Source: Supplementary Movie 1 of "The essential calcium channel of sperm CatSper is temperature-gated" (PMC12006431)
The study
The authors make patch-clamp recordings from mouse sperm taken from the cauda epididymis and test how temperature, internal pH, spermine and capacitation (the final maturation sperm undergo in the oviduct, here done in vitro) affect CatSper currents.

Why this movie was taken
It is the non-capacitated member of a set of three; the other two show sperm after 45 and 90 min of capacitation. The sperm are from CatSper1+/+ (wild-type) mice, plated on a coverslip in high saline solution and filmed soon after isolation. Single panel, DIC (transmitted light), no fluorescent marker or dye. The description refers to one spermatozoon; other cells are partly in view. The paper names the midpiece (the neck region) and the principal piece of the flagellum. Recorded at 500 frames per second and slowed to 100 for playback; if no frames were dropped, frames are 2 ms apart and the 101 frames cover about 0.2 s. No clock or scale bar is printed; the scale and temperature are not given.

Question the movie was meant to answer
How do the midpiece and the rest of the flagellum move in a sperm cell that has not been capacitated?

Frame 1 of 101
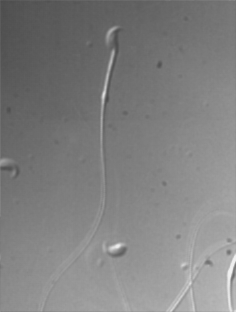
The system is a mouse sperm cell, an engine built around one flagellum. Behind the hooked head, the thick midpiece carries the mitochondrial sheath. It ends at a small swelling, where the annulus should lie, perhaps with a remnant of cytoplasmic droplet. Beyond it runs the thinner principal piece, whose distal end leaves the field.

From other work, dyneins slide the axonemal microtubules using ATP, and alternating activity on opposite sides of the axoneme turns sliding into bends that travel tailward. CatSper channels sit in the principal-piece membrane. The calcium they admit, favoured by a more alkaline cytoplasm, supports the deep, asymmetric bends of hyperactivation, which normally develops with capacitation. This uncapacitated cell provides the baseline: how far does the midpiece bend, and how does the beat travel along the rest of the tail?

At this instant the flagellum holds a shallow S. The midpiece is nearly straight, with a slight angle at its junction with the principal piece, and the stronger curvature lies well down the principal piece. Bending is therefore modest near the head, with no tight proximal bend of the hyperactivated kind. One frame cannot show whether these curves are travelling, or whether the head is stuck to the glass.

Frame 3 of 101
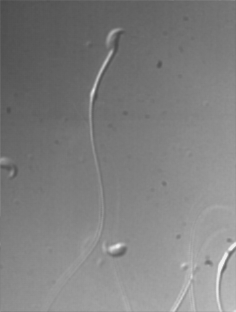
The flagellum is actively beating: a new bend is building at its base while an older one travels toward the tip. Over about 4 ms, the midpiece swings roughly 13° away from the hooked side of the head. A shallow bend, concave toward the hook side, appears in its distal half and across the annulus region into the proximal principal piece, while the half nearest the head stays straight. Meanwhile the opposite bend in the principal piece has moved tailward by roughly a third to half a midpiece length, so the S shape was a travelling wave.

Dyneins on one side of the axoneme are probably driving the proximal bend, with sliding activity propagating ahead of it. The head turns with the midpiece, by about the same angle, while the neck hardly shifts. Head and proximal midpiece therefore swing as one stiff unit about the neck, as expected if the cell is loosely held there. The fainter distal tail has probably left the focal plane, so its amplitude is uncertain.

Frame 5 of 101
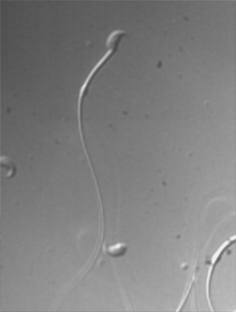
The proximal bend is still being loaded with curvature, while the older bend moves on down the tail. Over another 4 ms or so, the midpiece swings about 12° further from the hook side at a roughly steady pace. The arc deepens noticeably, but its apex stays at or just beyond the annulus, so this bend is growing more than travelling. The opposite bend in the principal piece advances by roughly another third of a midpiece length.

Dyneins on the same side of the axoneme probably remain active near the base, with the switch to the opposing set not yet reached there. The curvature still passes smoothly across the annulus region, without a sharp kink in the midpiece, and the proximal half of the midpiece remains nearly straight.

The head again turns almost as far as the midpiece, by about 11°, about a neck that stays nearly in place. Most of this swing is thus rotation of a stiff head and proximal midpiece, with little flexing at the neck. Loose attachment near the neck would explain why the cell pivots instead of advancing. Only the return stroke will show whether the beat is symmetric.

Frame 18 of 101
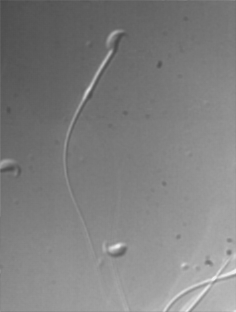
The flagellum has completed its outward swing and begun the return stroke, so the bend that had been growing near the base is now launched down the tail. The midpiece swings a little further from the hook side, holds its greatest deflection about 8 to 12 ms into the interval, then swings back and is nearly straight again. The bend apex barely moves at first. It then runs tailward by about a midpiece length, mostly in the last 8 ms, while the older opposite bend passes into the blurred distal tail.

Growth followed by release fits dynein activity switching sides near the base while the earlier bend propagates. Passive elastic recoil of the midpiece could also help straighten it. The midpiece thus relaxes rather than locking into a sustained deep bend.

The head rotates outward with the midpiece and then back with it, while the neck stays nearly in place, strengthening the case for a loose attachment that acts as a pivot. The midpiece has not yet clearly bent the opposite way, so beat symmetry remains open.

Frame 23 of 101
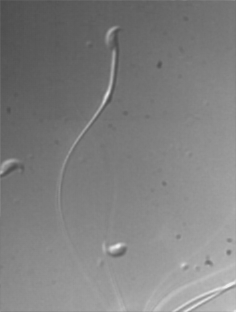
The flagellum has now started its reverse bend, showing that this midpiece flexes in both directions. Over about 10 ms, the midpiece swings roughly 20° toward the hook side at a fairly steady rate, passing from nearly straight into an arc concave away from the hook. Its curvature is concentrated in the distal midpiece and around the annulus, while the proximal half stays fairly straight. Meanwhile, the earlier bend travels most of a midpiece length down the principal piece.

The opposing dynein set has probably taken over near the base: elastic recoil could straighten the midpiece but would not readily carry it past straight, although stresses from the distal bend may contribute. The new bend is still growing, so the two strokes' amplitudes cannot yet be compared.

The head rocks with the midpiece, by about the same 20°, about a nearly stationary neck. Any attachment therefore still acts as a loose pivot rather than a clamp.

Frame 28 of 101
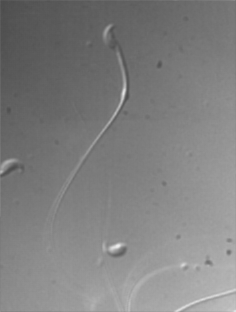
The reverse bend is still building over these 10 ms or so, and the midpiece is loading it much as it did the first bend. The midpiece swings another 15° or so toward the hook side, slowing over the last 4 ms as if nearing its turning point. Curvature deepens in the distal half of the midpiece and around the annulus, where the apex stays almost fixed, while the proximal half departs only about 5° from straight. The midpiece thus behaves as a stiff rod near the head with a flexible distal end. Meanwhile the opposite bend runs nearly a midpiece length down the principal piece.

The same dynein set is probably still active, with elastic and viscous resistance rising until it switches off. Maximum outward deflection came roughly 35 ms ago; if this is close to the opposite extreme, a full cycle would last about 70 ms or more, or at most roughly 14 Hz.

The head keeps rotating with the midpiece, slightly less far, so the neck yields a little too, supporting a loose pivot. Symmetry still awaits this stroke's peak.

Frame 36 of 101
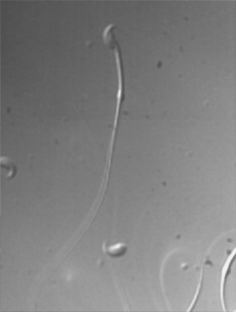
The flagellum has passed its hook-side extreme and released the reverse bend, so both directions now show the same build, brief hold and release. The midpiece moves only slightly further toward the hook side, stalls for about 4 ms midway through the interval, then swings back and is left with a shallow residual arc. Meanwhile, curvature that had been anchored near the annulus fades there and spreads weakly along the principal piece. The strongest principal-piece bend in focus now lies about two midpiece lengths beyond the annulus, and the older opposite bend has run into the blurred distal tail.

Dyneins near the base have probably switched sides again, with elastic recoil helping the midpiece straighten. The two extremes are roughly 44 ms apart, which measures the stroke toward the hook side; whether the stroke back takes as long is still to be seen.

The midpiece alternates without locking to one side. Its distal half bent further in this direction, by nearly 30° in all against just under 20° in the outward stroke, so the two bends are not mirror images there. The head turns back only about 5° during this recoil, so the neck region takes up much of the motion.

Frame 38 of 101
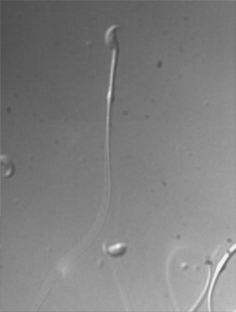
The flagellum has started its next outward bend at the base while the reverse bend runs on toward the tip, restoring an S-shaped tail. Over about 4 ms, the midpiece swings some 10° away from the hook side at a steady rate, loses its residual arc and becomes nearly straight. Just beyond the annulus, the proximal principal piece now curves slightly, concave toward the hook side. The reverse bend advances by roughly half a midpiece length and appears somewhat tighter.

Dynein activity has probably already switched near the base, since this new curvature goes beyond what recoil alone would readily give. This shape closely resembles the one at the start of the movie, about 74 ms ago. If it marks the same phase, the cycle is near 75 ms (13 to 14 Hz). With the hook-ward stroke having taken roughly 44 ms, its two halves would be unequal in duration.

The head rocks slightly with the midpiece about the neck, again favouring a loose pivot.

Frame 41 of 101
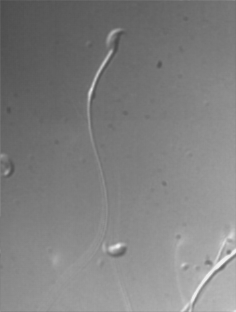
The flagellum is loading its second outward bend at the base while the reverse bend continues toward the tip, deepening the S. Over about 6 ms the midpiece swings roughly 20° away from the hook side, at a steady rate somewhat faster than in the preceding 4 ms. It becomes a smooth arc concave toward the hook side, curved mainly in its distal half and across the annulus. The apex stays just beyond the annulus while the reverse bend runs about two-thirds of a midpiece length down the principal piece.

Growth at a nearly fixed site, with no straightening yet, suggests that the same dynein set is still active near the base. This is too much bending for recoil alone, which supports the earlier inference of a switch. The sequence also repeats that of the first outward bend, strengthening the estimate of a cycle near 75 ms.

The head rotates with the midpiece but less far, so the neck region flexes too. The stroke has not peaked, so its amplitude remains open.

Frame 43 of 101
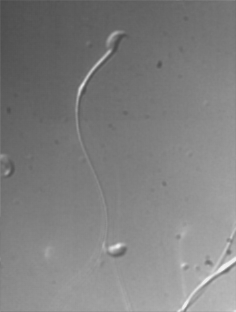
The flagellum is still loading its second outward bend, though the stroke may be starting to slow. The midpiece swings another 11° or so away from the hook side over about 4 ms, slightly less in the second half, making roughly 30° since it was nearly straight some 10 ms ago. The arc deepens from the mid-midpiece across the annulus into the proximal principal piece, with its strongest curvature still close to the annulus. Meanwhile the reverse bend moves about a third of a midpiece length further tailward.

The same dynein set near the base is probably still active, now against growing elastic and viscous resistance. The slowing is small, so it cannot yet mark the switch to the opposing set. The arc remains smooth and broad, without a tight proximal fold.

The head again turns with the midpiece but by a smaller angle, so the neck region keeps absorbing part of the swing.

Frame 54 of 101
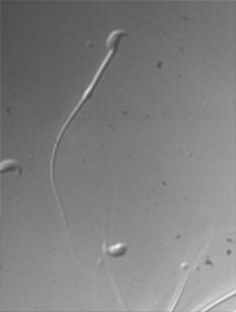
The flagellum has completed its second outward stroke and released that bend tailward, repeating the build, brief hold and release of the first. The midpiece swings slightly further from the hook side, peaks about 4 to 8 ms into this 22 ms interval, then returns gradually and is nearly straight again. The bend first spreads into a broad arc through the principal piece. Its strongest curvature then settles more than a midpiece length beyond the annulus, while the older reverse bend passes into the blurred distal tail.

Dyneins near the base have probably switched sides again, helped by recoil; a clear reverse bend has not yet formed.

Successive outward peaks lie roughly 72 ms apart, as do the two nearly straight return phases, so the cycle is about 14 Hz. The half-beats differ: roughly 44 ms toward the hook side and 28 ms back. The beat therefore seems uneven in timing, though regular and without a locked midpiece bend.

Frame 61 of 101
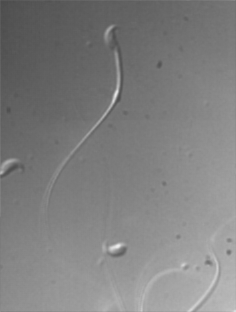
The flagellum is building its second reverse bend at the base while the outward bend travels on toward the tip. Over about 14 ms, the midpiece swings some 30° toward the hook side at a nearly steady 2° per ms and goes from almost straight to an arc concave away from the hook. Curvature starts in the distal midpiece and around the annulus and stays concentrated there, while the proximal half remains within about 5° of straight. The outward bend runs roughly a midpiece length further into the blurred distal tail.

The dynein set opposing the outward stroke is now probably active near the base, since recoil would not readily carry the midpiece past straight. Speed and bend site closely match the first reverse stroke one cycle earlier, supporting a regular beat near 14 Hz. There is no slowing yet, so the turning point is not reached.

The head rotates in the same sense, through nearly the same angle, with only a little flexing at the neck.

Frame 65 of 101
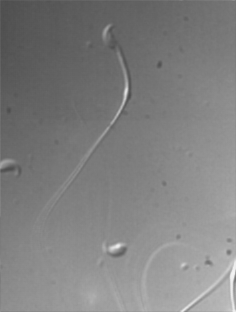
The reverse bend is close to fully loaded, and the flagellum is slowing toward its hook-side extreme. Over about 8 ms the midpiece swings another 10 to 13° toward the hook side, at roughly 1.5° per ms against about 2° before, but it has not yet stalled. The bend itself deepens only slightly: the proximal principal piece turns in the same sense as the midpiece, and the apex stays near the annulus. Much of this late swing is therefore rotation of the cell about the neck region, with the head rocking by several degrees, rather than new curvature.

The same dynein set is probably still active near the base, its sliding increasingly balanced by elastic and viscous resistance. Meanwhile the outward bend travels about half a midpiece length further into the blurred distal tail, leaving a long, nearly straight stretch behind it. The same slowing appeared one cycle (about 72 ms) earlier, supporting a repeatable beat.

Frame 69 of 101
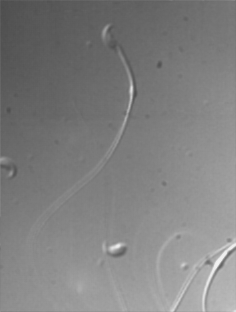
The flagellum is reaching its second hook-side extreme and already passing the reverse bend to the principal piece. Over about 8 ms the midpiece creeps only 5 to 6° further toward the hook side, hardly moving in the last 2 ms. The proximal principal piece sweeps the same way, by up to about half a midpiece length. Curvature that was concentrated near the annulus now spreads into a broad arc extending about one and a half midpiece lengths beyond it, while the outward bend advances more slowly in the blurred distal tail.

Bend propagation has thus begun before any visible midpiece recoil. Probably sliding is spreading tailward while active and resistive forces near the base come into balance; whether the opposing dyneins have switched on yet cannot be seen. This near-stall comes about 72 ms after the first hook-side one and roughly 44 to 48 ms after the last outward peak, supporting a regular beat near 14 Hz with unequal halves. The head stays almost still.

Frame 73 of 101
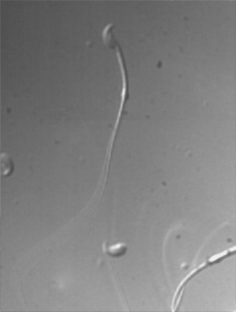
The flagellum has released its second reverse bend, and the base is now recoiling outward. The midpiece holds its hook-side extreme for roughly 2 ms, then swings about 10° away from the hook side over the next 6 ms at a steady rate, keeping a shallow residual arc. Meanwhile the broad arc in the principal piece gathers into a more localised bend about two midpiece lengths beyond the annulus. Between the two, the proximal principal piece straightens and may be starting to curve the opposite way.

Elastic recoil can explain the midpiece motion, though dyneins have probably switched sides near the base. If that faint opposite curve is real, the next bend first shows beyond the annulus, perhaps because the sheathed midpiece is stiffer and lags.

This shape matches the release about 74 ms earlier, so the roughly 14 Hz beat repeats a full cycle in both directions, without the midpiece locking. The head stays nearly still, so flexing at the neck absorbs the swing.

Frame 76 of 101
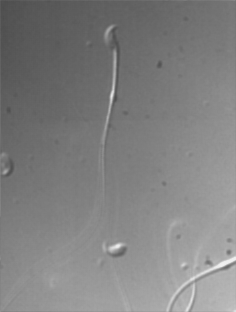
The flagellum is starting its third outward bend, which now shows clearly in the proximal principal piece before the midpiece has curved that way. Over about 6 ms the midpiece swings another 12° or so away from the hook side, at roughly 2° per ms, and loses most of its residual arc. The curve I suspected in the last note is real: the principal piece turns concave toward the hook side, centred about one midpiece length beyond the annulus. The reverse bend runs roughly half a midpiece length further, into the blurred tail.

Recoil could straighten the midpiece but would not readily create this opposite curve, so dyneins have probably already switched sides. The midpiece may lag because it is stiffer, although residual reverse curvature could also mask its new bending.

A similar S shape appeared about 76 ms earlier, keeping the beat at 13 to 14 Hz. The head rotates a few degrees with the midpiece, again as if loosely pivoted.

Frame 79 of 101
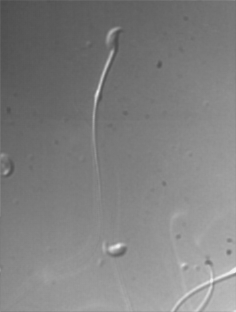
The midpiece has now joined the third outward bend, so the curve that first showed in the principal piece is extending headward across the annulus. Over about 6 ms the midpiece swings some 15° away from the hook side, at about 2.5° per ms with no sign of slowing, passing from nearly straight to a shallow arc concave toward the hook. Curvature that was centred about one midpiece length beyond the annulus now runs from the distal midpiece into the proximal principal piece, while the older reverse bend advances by roughly half a midpiece length.

The same dynein set is probably still building this bend near the base. The midpiece's delay fits either higher stiffness or leftover reverse curvature fading; it need not mean that activity begins in the principal piece.

A closely similar arc formed about 76 ms earlier, keeping the beat near 13 to 14 Hz. The head rotates the same way by a smaller angle, so the neck still flexes.

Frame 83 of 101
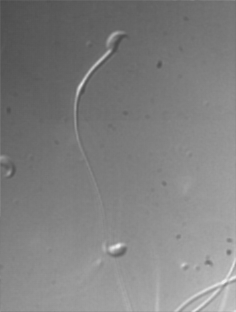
The third outward bend is still being loaded, but the stroke is starting to slow. Over about 8 ms the midpiece swings another 20° or so away from the hook side, easing from roughly 3° to 2° per ms. Its arc deepens smoothly from the mid-midpiece across the annulus into the proximal principal piece, with no tight fold. The adjoining principal piece now slants back toward the hook side, steepening the S, while the older reverse bend is too blurred further down to time well.

The same dynein set is probably still active near the base, against rising elastic and viscous resistance. The midpiece's lag behind the principal piece has closed, so that lag was brief.

The head turns as far as the midpiece as a whole, so much of this swing is rotation of a stiff head and proximal midpiece about the loose neck pivot, as in the earlier outward strokes.

The last outward peak came about 72 to 76 ms ago and this one has not arrived, so this cycle is probably slightly longer, nearer 13 Hz than 14.

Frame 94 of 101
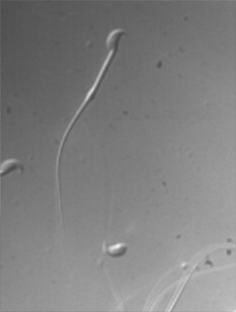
The flagellum has completed its third outward stroke and released the bend tailward, so the outward build, hold and release has now occurred three times. The midpiece swings only slightly further from the hook side, reaches its extreme about 4 to 8 ms into the interval and barely moves for several ms. It then swings back roughly 15°, mostly in the last 8 ms, and is nearly straight. During the hold, curvature already spreads from the annulus into a broad arc down the principal piece. The main bend then settles a little over a midpiece length beyond the annulus, so propagation again starts before visible recoil.

Recoil probably helps straighten the midpiece. A faint opposite curve across the annulus suggests that the opposing dyneins are taking over, but it is too slight to be sure.

This outward peak follows the last by about 80 ms, compared with 72 ms before, confirming a slower cycle (about 12.5 Hz). The beat therefore varies modestly in timing while still alternating, without a locked midpiece bend.

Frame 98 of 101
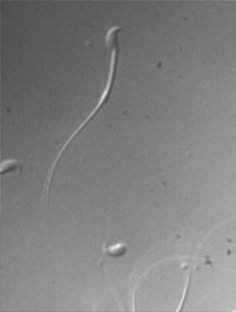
The flagellum has committed to its third reverse bend, so the faint opposite curve I was unsure of was its start. Over about 8 ms the midpiece swings some 15° toward the hook side at a nearly steady 2° per ms, becoming an arc concave away from the hook. Curvature concentrates in the distal midpiece and across the annulus, while the proximal half stays fairly straight. The outward bend meanwhile runs roughly half a midpiece length further down the principal piece, restoring the S.

Recoil would not readily carry the midpiece past straight, so the opposing dyneins are probably now active near the base. This bend includes the distal midpiece from the outset, whereas the last outward bend appeared first beyond the annulus. That makes midpiece stiffness alone a weaker explanation for the earlier lag; leftover curvature fits better.

The nearly straight starting phase came about 80 ms after its counterpart, matching the slower cycle near 12.5 Hz. The head rotates the same way by a smaller angle, so the neck still flexes. This stroke has not peaked.

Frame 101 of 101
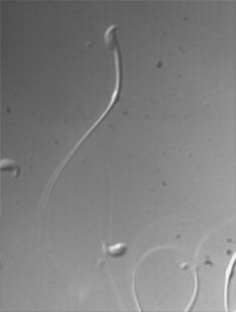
The flagellum is still loading its third reverse bend as the movie ends. Over about 6 ms, the midpiece swings another 12° or so toward the hook side, at roughly 2° per ms without stalling. Its distal half curves further while the proximal half stays within about 5° of straight, and the outward bend runs half a midpiece length or more into the blurred tail. The opposing dyneins are probably still active near the base. The head rotates almost as far, again pivoting loosely at the neck.

Over about two and a half cycles, this uncapacitated midpiece rocks through roughly 60° about the neck at 12.5 to 14 Hz, largely as a stiff rod. It bends only in its distal half and across the annulus, by less than 20° one way and nearly 30° the other, then sends each bend tailward. Timing is uneven: roughly 45 ms toward the hook side and 28 to 34 ms back. Low CatSper-dependent calcium entry could fit this pattern, but calcium is not measured here, and one loosely held cell cannot show what capacitation changes.

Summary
This mouse sperm cell beats by forming bends near the base of its flagellum and sending them tailward, probably through alternating dynein activity on opposite sides of the axoneme, helped by elastic recoil. The midpiece reached its outward extreme, away from the hook side, at about 16–20, 88–92 and 168–172 ms. Its hook-side extremes came near 62 and 136 ms, and a third hook-side stroke was still building at 200 ms. Each completed stroke built curvature around the annulus, held briefly, then released a bend into the principal piece. The cycle lasted about 72–80 ms (12.5–14 Hz), assuming 2 ms frames. Swings toward the hook side took about 44–46 ms, and swings back 28–34 ms. The head rocked through about 50° with the midpiece, which swung about 60°, around a nearly fixed neck, so the cell was probably loosely held to the glass. From other work, calcium entering through principal-piece CatSper supports hyperactivated, asymmetric bending (PMC9205950); this movie does not measure calcium or CatSper activity.

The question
In this uncapacitated cell the midpiece is stiff near the head. Its proximal half never bends more than about 6°, and head and midpiece rock together around the neck. Bending is confined to the distal half and the annulus region, where it alternates: under 20° at the outward extreme (frames 9, 45, 86) and nearly 30° at the hook-side extreme (frames 31, 69), with straightening between (frames 18, 54, 76, 94). The principal piece carries alternating bends tailward, often as an S (frames 1, 41, 76, 101). Measured over the traceable tail, the two directions are not equal: the proximal principal piece curves about 35° toward the hook side but only about 7–20° the other way, the reverse of the midpiece's bias. The distal tail blurs or leaves the field, so symmetry of the whole beat is only partly answered. In the companion movies of capacitated sperm, the midpiece bends 60–85° in sampled frames, half or more of it in the proximal half, so this one is rigid by comparison. Each movie shows only one or a few cells.

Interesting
First, the beat has a built-in bias even without capacitation. The half-beats differ in duration, and the average shape is concave away from the hook in the midpiece and concave toward it in the principal piece. Most tethered mouse sperm in another study had the same mean shape (PMC8159377), so it is probably intrinsic, although attachment could add to it. I am fairly sure of the bias, unsure of its cause; tracking free and tethered wild-type and CatSper-null sperm would help.

Second, curvature stays anchored around the annulus, then spreads tailward before the midpiece visibly recoils (frames 65–73, 83–94). The stiffness change there, or a possible droplet remnant, may set where bends are released. The anchoring is clear, the mechanism a guess. Stiffness measurements, and comparing cells with and without droplets, could test it. How capacitation lets the proximal half bend is open.

Third, a neighbouring head at the edge of the field rocks with a period of about 70 ms, close to the main cell's. Its outline looks rounder each time it swivels partly out of view (frames 8, 41, 76), so this is probably rocking about its own attachment; rolling about its long axis is not shown. Two cells near 14 Hz are faster than the 7 Hz reported for tethered mouse sperm elsewhere (PMC8159377). A shared condition such as temperature may set the pace, or the frame interval may be longer than 2 ms. My confidence is low; filming the same cells at known temperatures would test this.

